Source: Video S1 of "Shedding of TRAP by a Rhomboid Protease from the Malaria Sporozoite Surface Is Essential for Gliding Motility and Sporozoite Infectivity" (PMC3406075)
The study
The authors make lines of the rodent malaria parasite Plasmodium berghei in which the TRAP gene is replaced by mutated or wild-type copies, and test what cleavage of TRAP does in sporozoites, the stage injected by mosquitoes.

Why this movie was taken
It is the control for live imaging of cleavage-site mutants. It shows TRAP-rWT, a recombinant line carrying a wild-type TRAP copy. Sporozoites from mosquito salivary glands, in 3% BSA/DMEM, were put in a glass-bottom dish at 37°C and filmed by laser scanning confocal microscopy. Single panel. Green is most likely cytoplasmic GFP, since the parent line expresses it under the ef1a promoter; the paper does not state the marker for this movie. The printed clock runs from 0 to 236 s. Its text is upside down, so the image appears flipped top to bottom and any turning direction would be reversed. No scale bar; frame interval not stated.

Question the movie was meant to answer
Do control sporozoites move on glass, and if so, in what pattern and how fast?

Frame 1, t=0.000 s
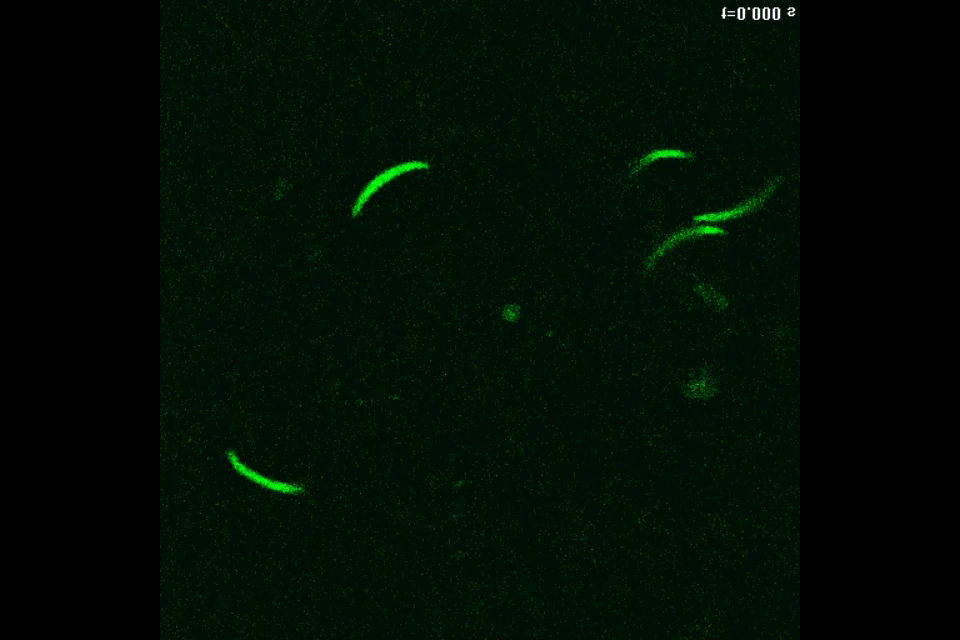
Salivary-gland sporozoites are slender, crescent-shaped cells that must glide through skin and into the liver without cilia or a crawling front. In work on this and related parasites, actin-myosin motors beneath the plasma membrane drive surface adhesins rearward. TRAP is one of these: it is secreted at the front end, its outer domains grip the substrate, its cytoplasmic tail couples to the motor, and a protease is thought to cut it loose so that adhesions can release. Because the cell is curved and stiffened by subpellicular microtubules, gliding on flat glass usually traces circles. This line carries a wild-type TRAP copy, so it sets the baseline of pattern and speed for judging cleavage mutants.

At time zero five sporozoites are clearly recognisable, their curved bodies filled by what is probably cytoplasmic GFP. Two are sharp along their whole length, so they lie flat in the focal plane, probably attached along much of the body. The other three, including two nearly touching, fade toward one end, which suggests that part of the body is tilted off the glass. Fainter, blurred bodies may be sporozoites out of focus or upright, or gland debris. A single frame cannot show who is moving, or which end leads.

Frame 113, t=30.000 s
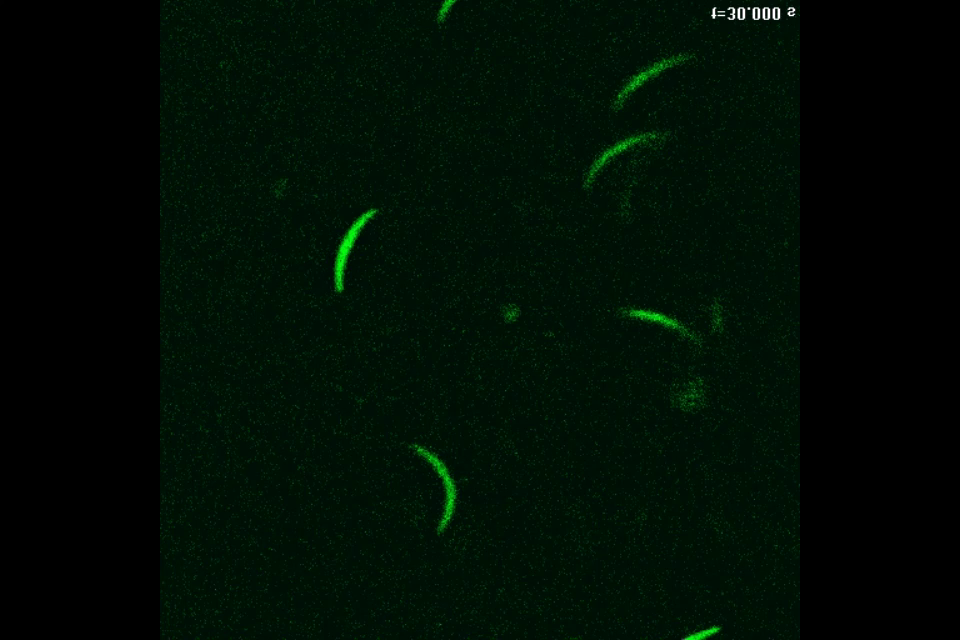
The control sporozoites glide, and they cycle between gripping and releasing the glass. One of the nearly touching pair keeps a blunt half-circle going for all 30 s, covering roughly three body lengths, or about 1 µm/s if a sporozoite is 10-12 µm long. Its partner stays pinned by one tip for several seconds, lays its body back down, then glides along a similar arc. The neighbour it crosses stays nearly in place, its body lifting until little more than a tip is in focus. The sharp sporozoite nearest the centre rests until 24 s, then covers most of a body length by 30 s. Such stop-and-go probably reflects adhesion turnover: motor force moves the cell only where grips form at the front and release behind.

Most gliders turn one way; one in the lower field appears to turn the opposite way. The sharp cell at lower left detached within about 14 s, so lying flat did not mean lasting attachment; the lower-field glider may be it, resettled. Another sporozoite attached tip-first beside a blurred body, then glided off.

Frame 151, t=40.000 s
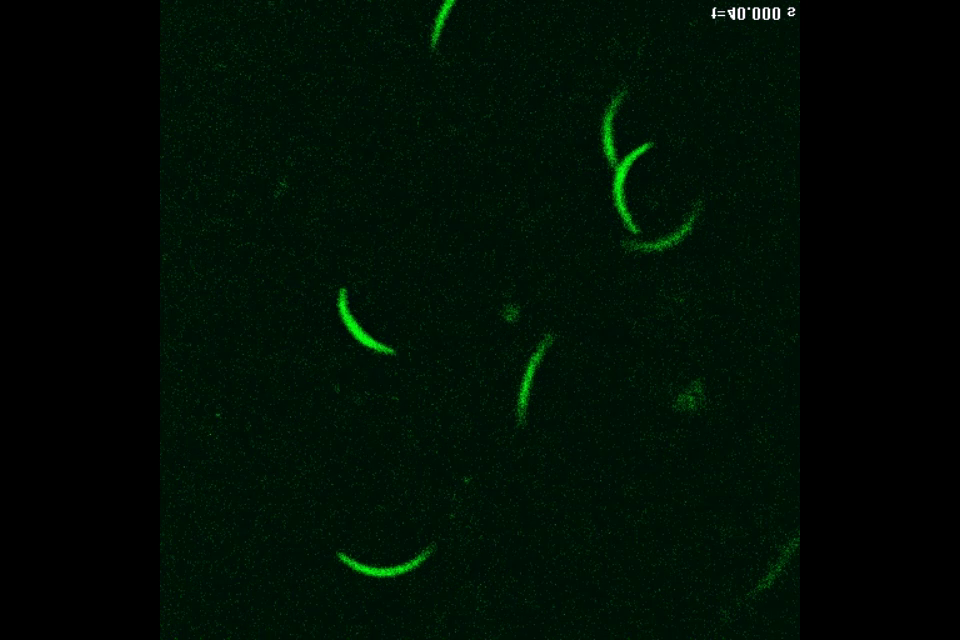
The gliders keep their crescent bodies nearly bent to the arc they trace while their speeds differ widely. This is expected if a stiff, curved body sets the path and adhesion turnover sets the pace. Assuming 10-12 µm per cell, the fastest two cover almost two body lengths in 10 s, about 2 µm/s, while the slowest covers a little over half a length. Speed also shifts within single cells: one of the fast pair barely moves for 2 s, then sweeps nearly half a circle, probably as a rear grip lets go.

The sporozoite lifted earlier keeps one tip near its original spot, then lays its whole body back on the glass by 40 s, so a tip grip can seed full reattachment. Another, at the edge, fades and blurs, probably lifting off. The lower-field glider holds its opposite turn through a further body length, so reversed turning is sustained; it may be attached by its other face.

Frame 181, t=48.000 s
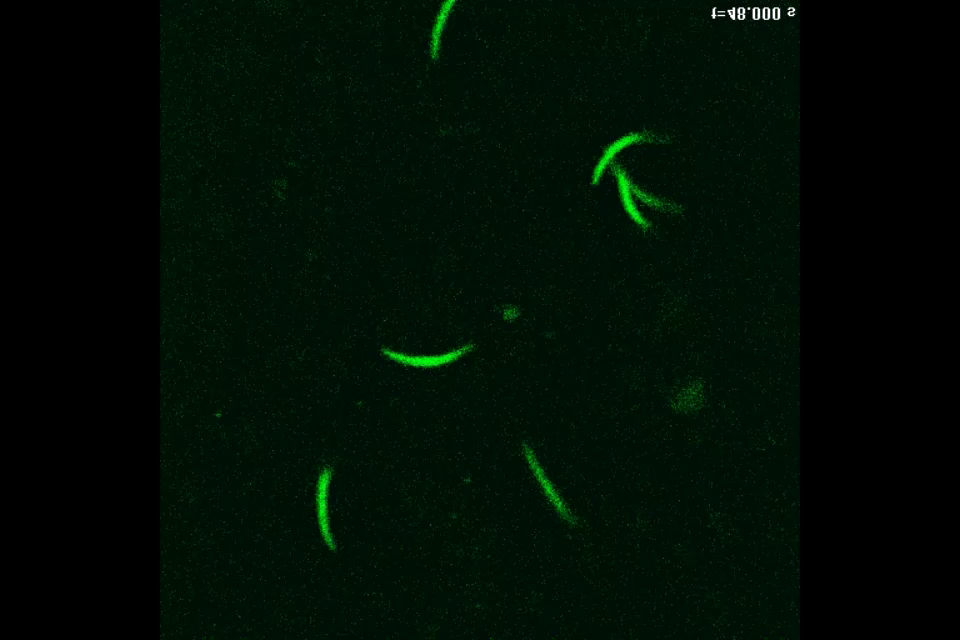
The sporozoites keep circling in their established directions, and gliding holds up even when one meets another. The fastest, in the cluster of three, sweeps a little over half a circle, about two body lengths in 8 s (roughly 2.5 µm/s at 10-12 µm per cell). It does not stall for long when it crosses a neighbour, so its motor force is apparently enough to pass a body in its path. Within the cluster, one sporozoite slides forward more slowly while another dims, probably lifting partly off the glass; their overlap leaves uncertain which is which.

The sharp cell nearest the centre advances under one body length, and the cell at the upper edge barely moves, so pace still varies widely among neighbours carrying the same wild-type TRAP. The lower-field sporozoite keeps its opposite turn. The dim central glider covers just over one length while looking nearly straight, probably because its curved body is tilted rather than unbent. The blurred edge cell disappears, having either detached or glided out of view.

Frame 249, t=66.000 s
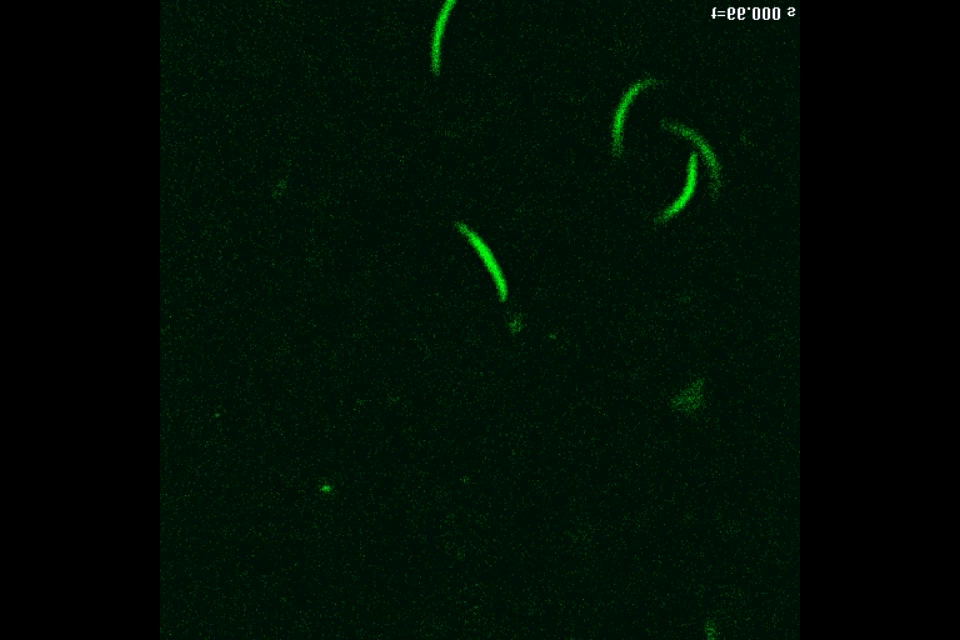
The sporozoites keep gliding mostly in one turning direction, while individual cells switch between moving and lifting off. In the cluster, the bright cell stays put for about 10 s, partly raised, then lays its whole body down and sweeps forward. Its two dimmer neighbours circle past it, covering roughly two and a half to three body lengths in 18 s (about 1.5-2 µm/s at 10-12 µm per cell), one pausing briefly on the way.

The central cell creeps until its front meets the small blurred body, curves past and nudges it, speeds up, then slows again. The lower-left cell lifts until only one tip stays in focus, probably because grips along its body let go while the tip holds.

The dim glider reverses its curvature and then nearly leaves view; its earlier straightness may have been the start of a roll onto its other face. The upper-edge cell only creeps, so its adhesions may be turning over slowly.

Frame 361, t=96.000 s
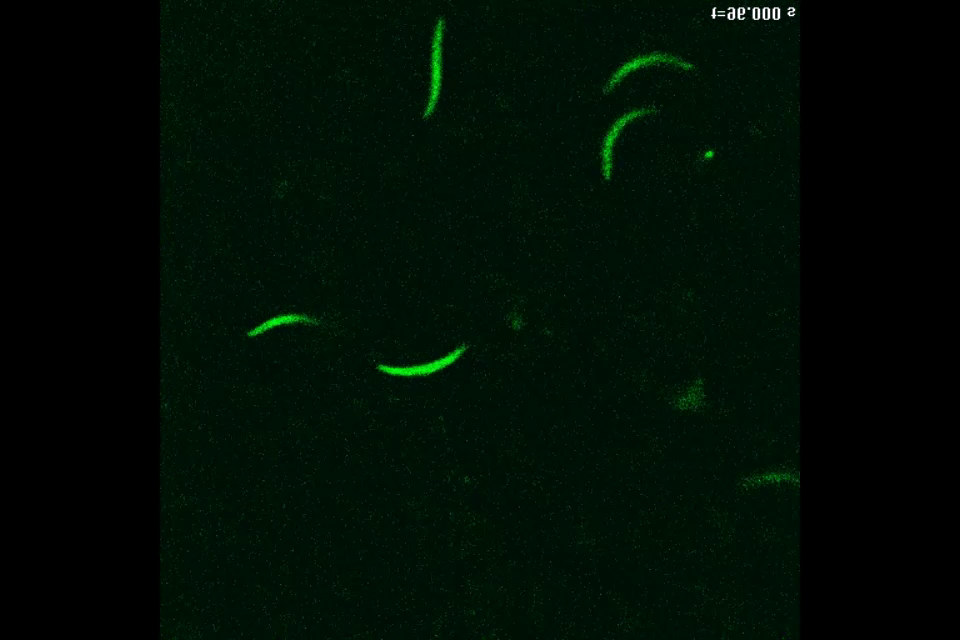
The control sporozoites sustain near-circular gliding when grips turn over smoothly. The central cell, which had been creeping, now runs without an obvious pause through about two-thirds of a circle, roughly 3.5 body lengths in 30 s (1.2-1.5 µm/s at 10-12 µm per cell). In the cluster, two sporozoites keep circling in the same direction at unequal speeds. The third leaves focus, and a bright point appears by 80 s; this is probably the third cell standing on one tip, since the point drifts only about half a body length.

The lower-left tip lets go by 74 s. A sporozoite lands tip-first farther up by 80 s, touches the central cell's front at 86 s, disappears, and a cell lies nearly flat close by at 96 s. This may be one cell reattaching repeatedly, but the gaps leave identity open.

The upper-edge cell creeps only half a length while its bend straightens and slightly reverses, perhaps as it rolls, as suggested for the dim glider. Another faint sporozoite enters at the lower edge of the field's side.

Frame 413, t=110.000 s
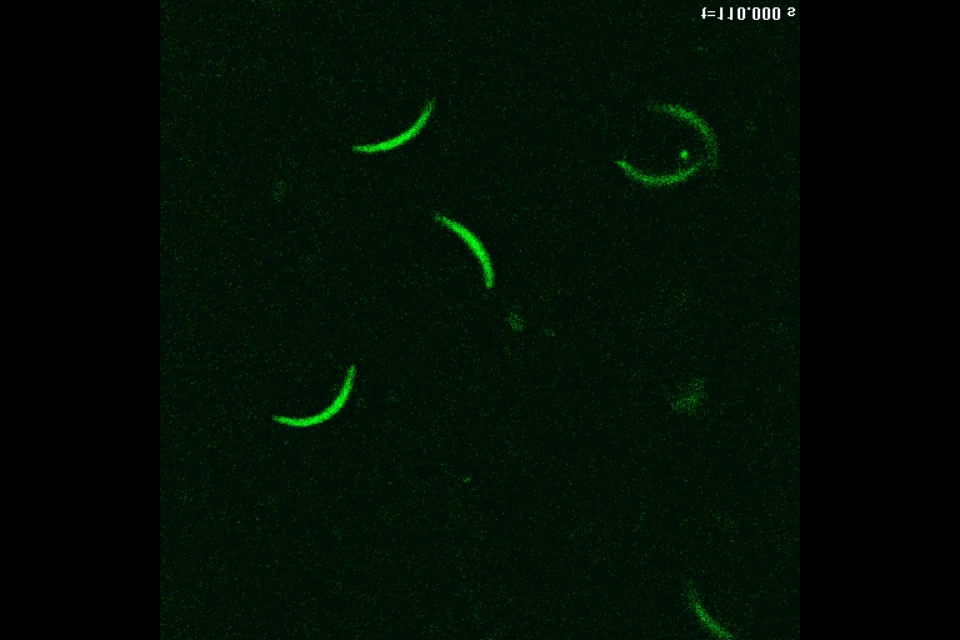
The upper-edge sporozoite shows how wild-type cells can leave a near-stall. It creeps for about 6 s with its body nearly straight, then regains a full crescent and picks up speed, covering under one body length overall. It now curves opposite to its neighbours, which strengthens the idea that it rolled onto its other face. The stiff body would then steer the other way, while renewed release of a holding grip may let it speed up.

The recently landed left-hand cell brings its faded rear into focus within 4 s and sweeps a little over half a circle, about two body lengths (roughly 1.5 µm/s at 10-12 µm per cell). Full-length contact therefore leads straight into productive gliding. The central cell circles past the small blurred body without stopping, at a similar pace to before.

In the cluster, one cell covers about 2.4 lengths and the other 1.7, both circling around the bright point, which shifts only slightly, as expected of a cell held by one tip.

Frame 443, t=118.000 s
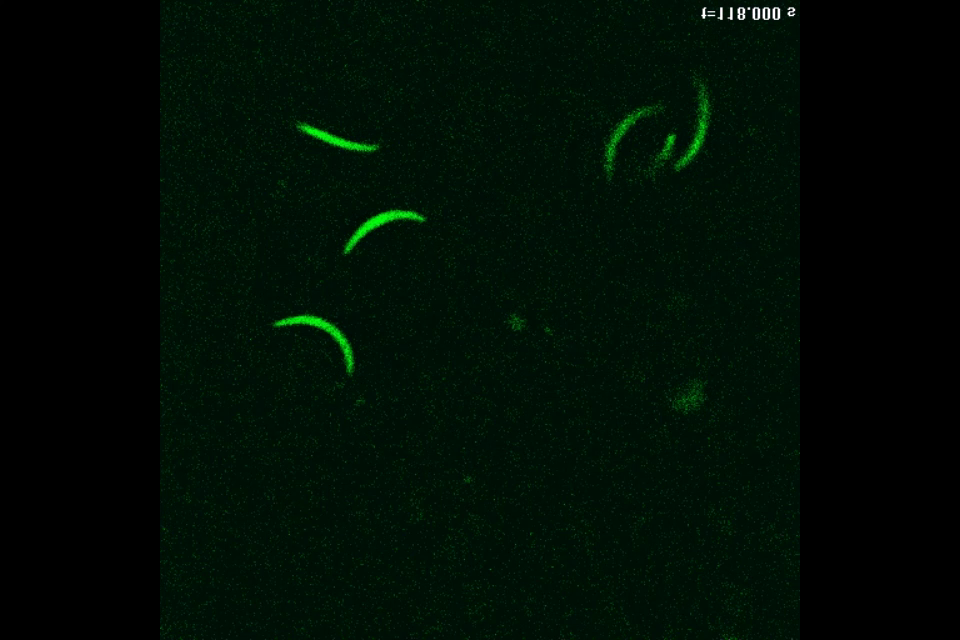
The sporozoites show that curvature in the plane of the glass, rather than travel itself, sets turning direction. The upper-edge cell and the central one pass side by side heading the same way, but bent in mirror image and tracing opposite turns. The upper cell's reversed turn lasts only until its front nearly stops at 116-118 s while its rear keeps closing in. Its body then looks straighter and shorter, probably because it is tilting or rolling again.

The central and left-hand cells glide about one body length in 8 s (roughly 1.3-1.6 µm/s at 10-12 µm per cell). The left-hand cell's rear ends where its front began, so the whole body follows one arc.

In the cluster, one sporozoite sweeps forward quickly, nearly stalls from 112 to 116 s, then advances again; the other covers almost a length. The bright point gives way to a short, fading body nearby by 118 s, supporting the idea of a cell standing on its tip and now tilting over, though overlap hides the transition. The lower-edge cell glides out of view.

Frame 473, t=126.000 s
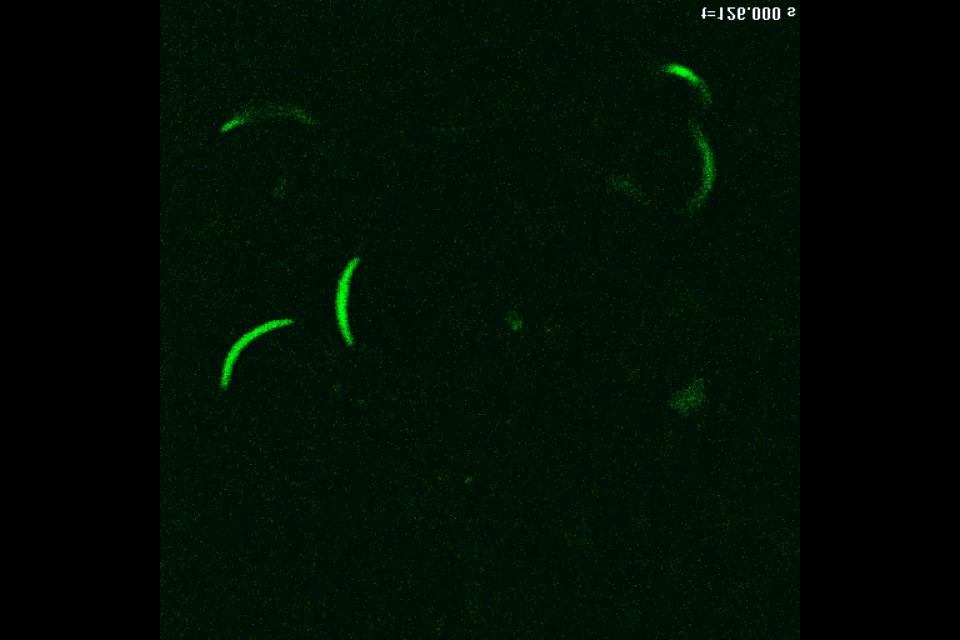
The upper-edge sporozoite switches turning direction by tilting its body and laying it down again, which supports the rolling idea. It shortens to a visible stub by 120 s while its rear end stays in focus. By 124 s a faint front reappears, bent to match its neighbours, and at 126 s the front tip is sharp while the rest is raised. Contact probably passed from rear to front.

The central and left-hand cells both slow sharply from about 120 to 122 s, then speed up, each covering a little under one body length in all. They never touch, and one cluster cell keeps moving, so grips probably released slowly in each cell independently.

That cluster cell sweeps more than half a circle, about two body lengths (2.5-3 µm/s at 10-12 µm per cell). Its partner jumps half a length, then stalls with its front in focus while its rear fades, suggesting that front grips hold as the rear lifts. The short, tilted body there swings across the circle and blurs further, so most of it is probably raised clear of the glass.

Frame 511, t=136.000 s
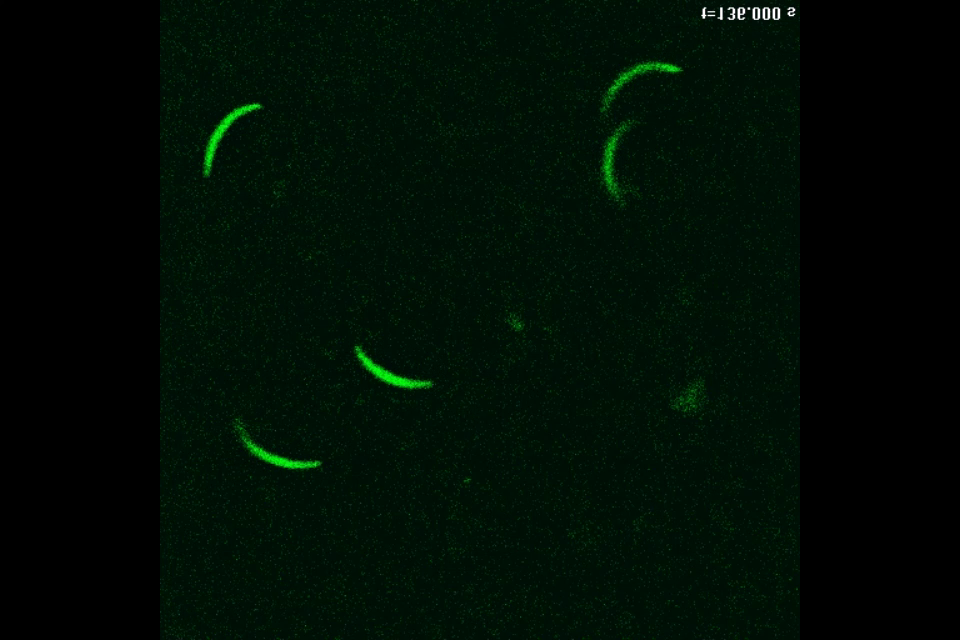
The upper-edge sporozoite completes its roll: its whole crescent is in focus by 128 s, and it then glides in the same turn as its neighbours. It gains only about half a body length, mostly after 132 s, so full contact does not bring immediate speed.

The central and left-hand cells now pause out of step, which supports independent grip release. The central cell slows from 128 to 134 s, then surges, while the left-hand cell nearly stalls until 128 s, then runs. Over 10 s they cover about 1.0 and 1.3 lengths (roughly 1.0-1.6 µm/s at 10-12 µm per cell). The left-hand rear fades at the end, probably lifting.

In the cluster, the faster cell passes inside its slower partner, sweeping nearly half a circle. The partner's rear regains focus as its front dims, so contact probably shifted rearward. The short body sharpens by 132 s without shifting far, so part of it still held the glass; it fades as the fast cell's front reaches it, perhaps hidden or displaced, though overlap obscures this.

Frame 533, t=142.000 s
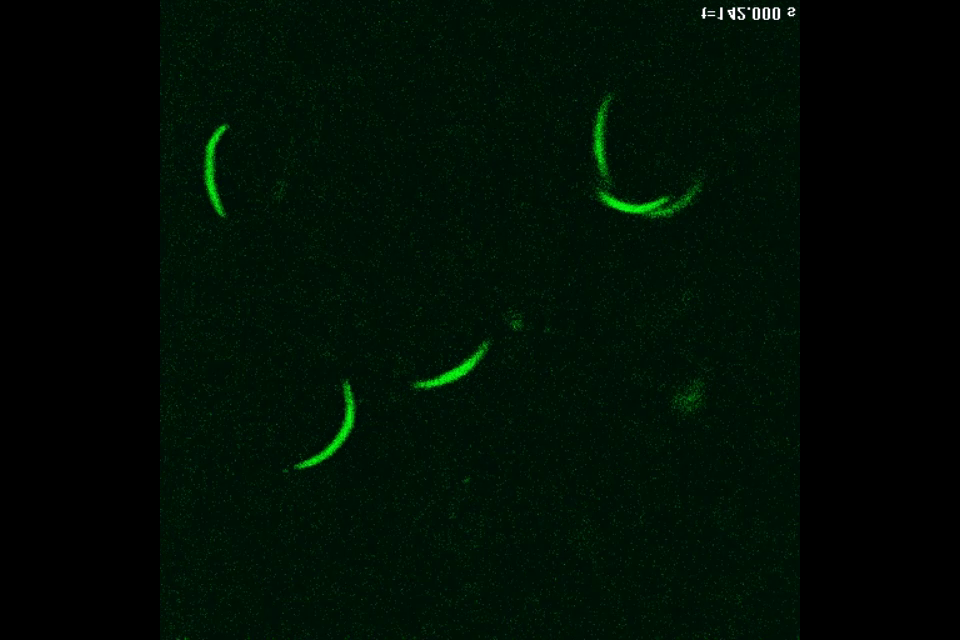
The left-hand sporozoite shows that a rear can come off the glass without ending gliding. Its faded rear is back in focus by 138 s, and the whole crescent follows its arc for about 0.8 body length in 6 s (roughly 1.3-1.6 µm/s at 10-12 µm per cell). Grips farther forward probably held and pulled while the rear briefly lifted. The central cell also covers about 0.8 length, straightening slightly as it nears the small blurred body; the rolled upper-edge cell manages only half a length and nearly stops after 140 s.

Several separated cells slow together in the last 2 s, so chance, a shared disturbance or uneven frame timing could explain it; this tempers the case for wholly independent pauses.

In the cluster, the trailing cell advances about 0.8 length until its front reaches the cell ahead. There a bright crescent and a dimmer arc separate by 142 s. The short third cell probably stayed and laid more of its body down, rather than being displaced, but overlap hides which is which.

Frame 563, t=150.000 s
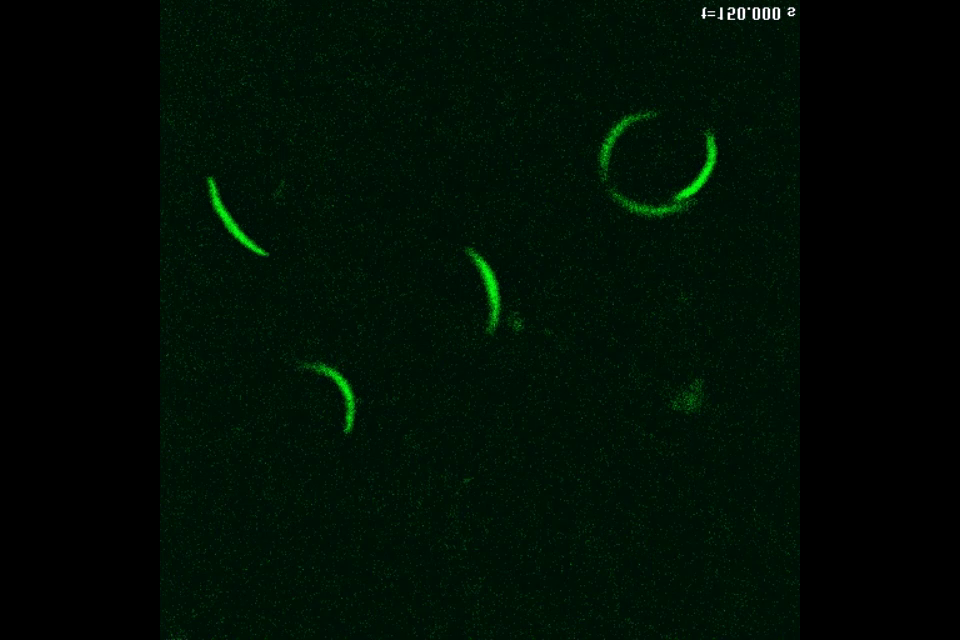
The three clustered sporozoites now all glide, and they chase one another around a single ring, so wild-type cells at very different speeds keep nearly the same radius, about half a body length. The dim leader sweeps more than half the ring, about 1.8 body lengths in 8 s (roughly 2.2-2.7 µm/s at 10-12 µm per cell), until its front almost reaches the rear of the last cell. The bright cell and the last cell each cover about 0.7-0.9 length. The formerly short, tip-standing cell has therefore probably laid down and resumed gliding, although overlap hides which one it is. The shared curvature probably sets the ring, with adhesion turnover setting each cell's pace.

The central cell curves past the small blurred body without stopping, covering about one length. The left-hand cell nearly stalls from 144 to 146 s, then creeps ahead as its front fades, perhaps because new grips there fail to form. The upper-edge cell creeps, then speeds up after 148 s. These pauses are out of step, which again favours independent grip release.

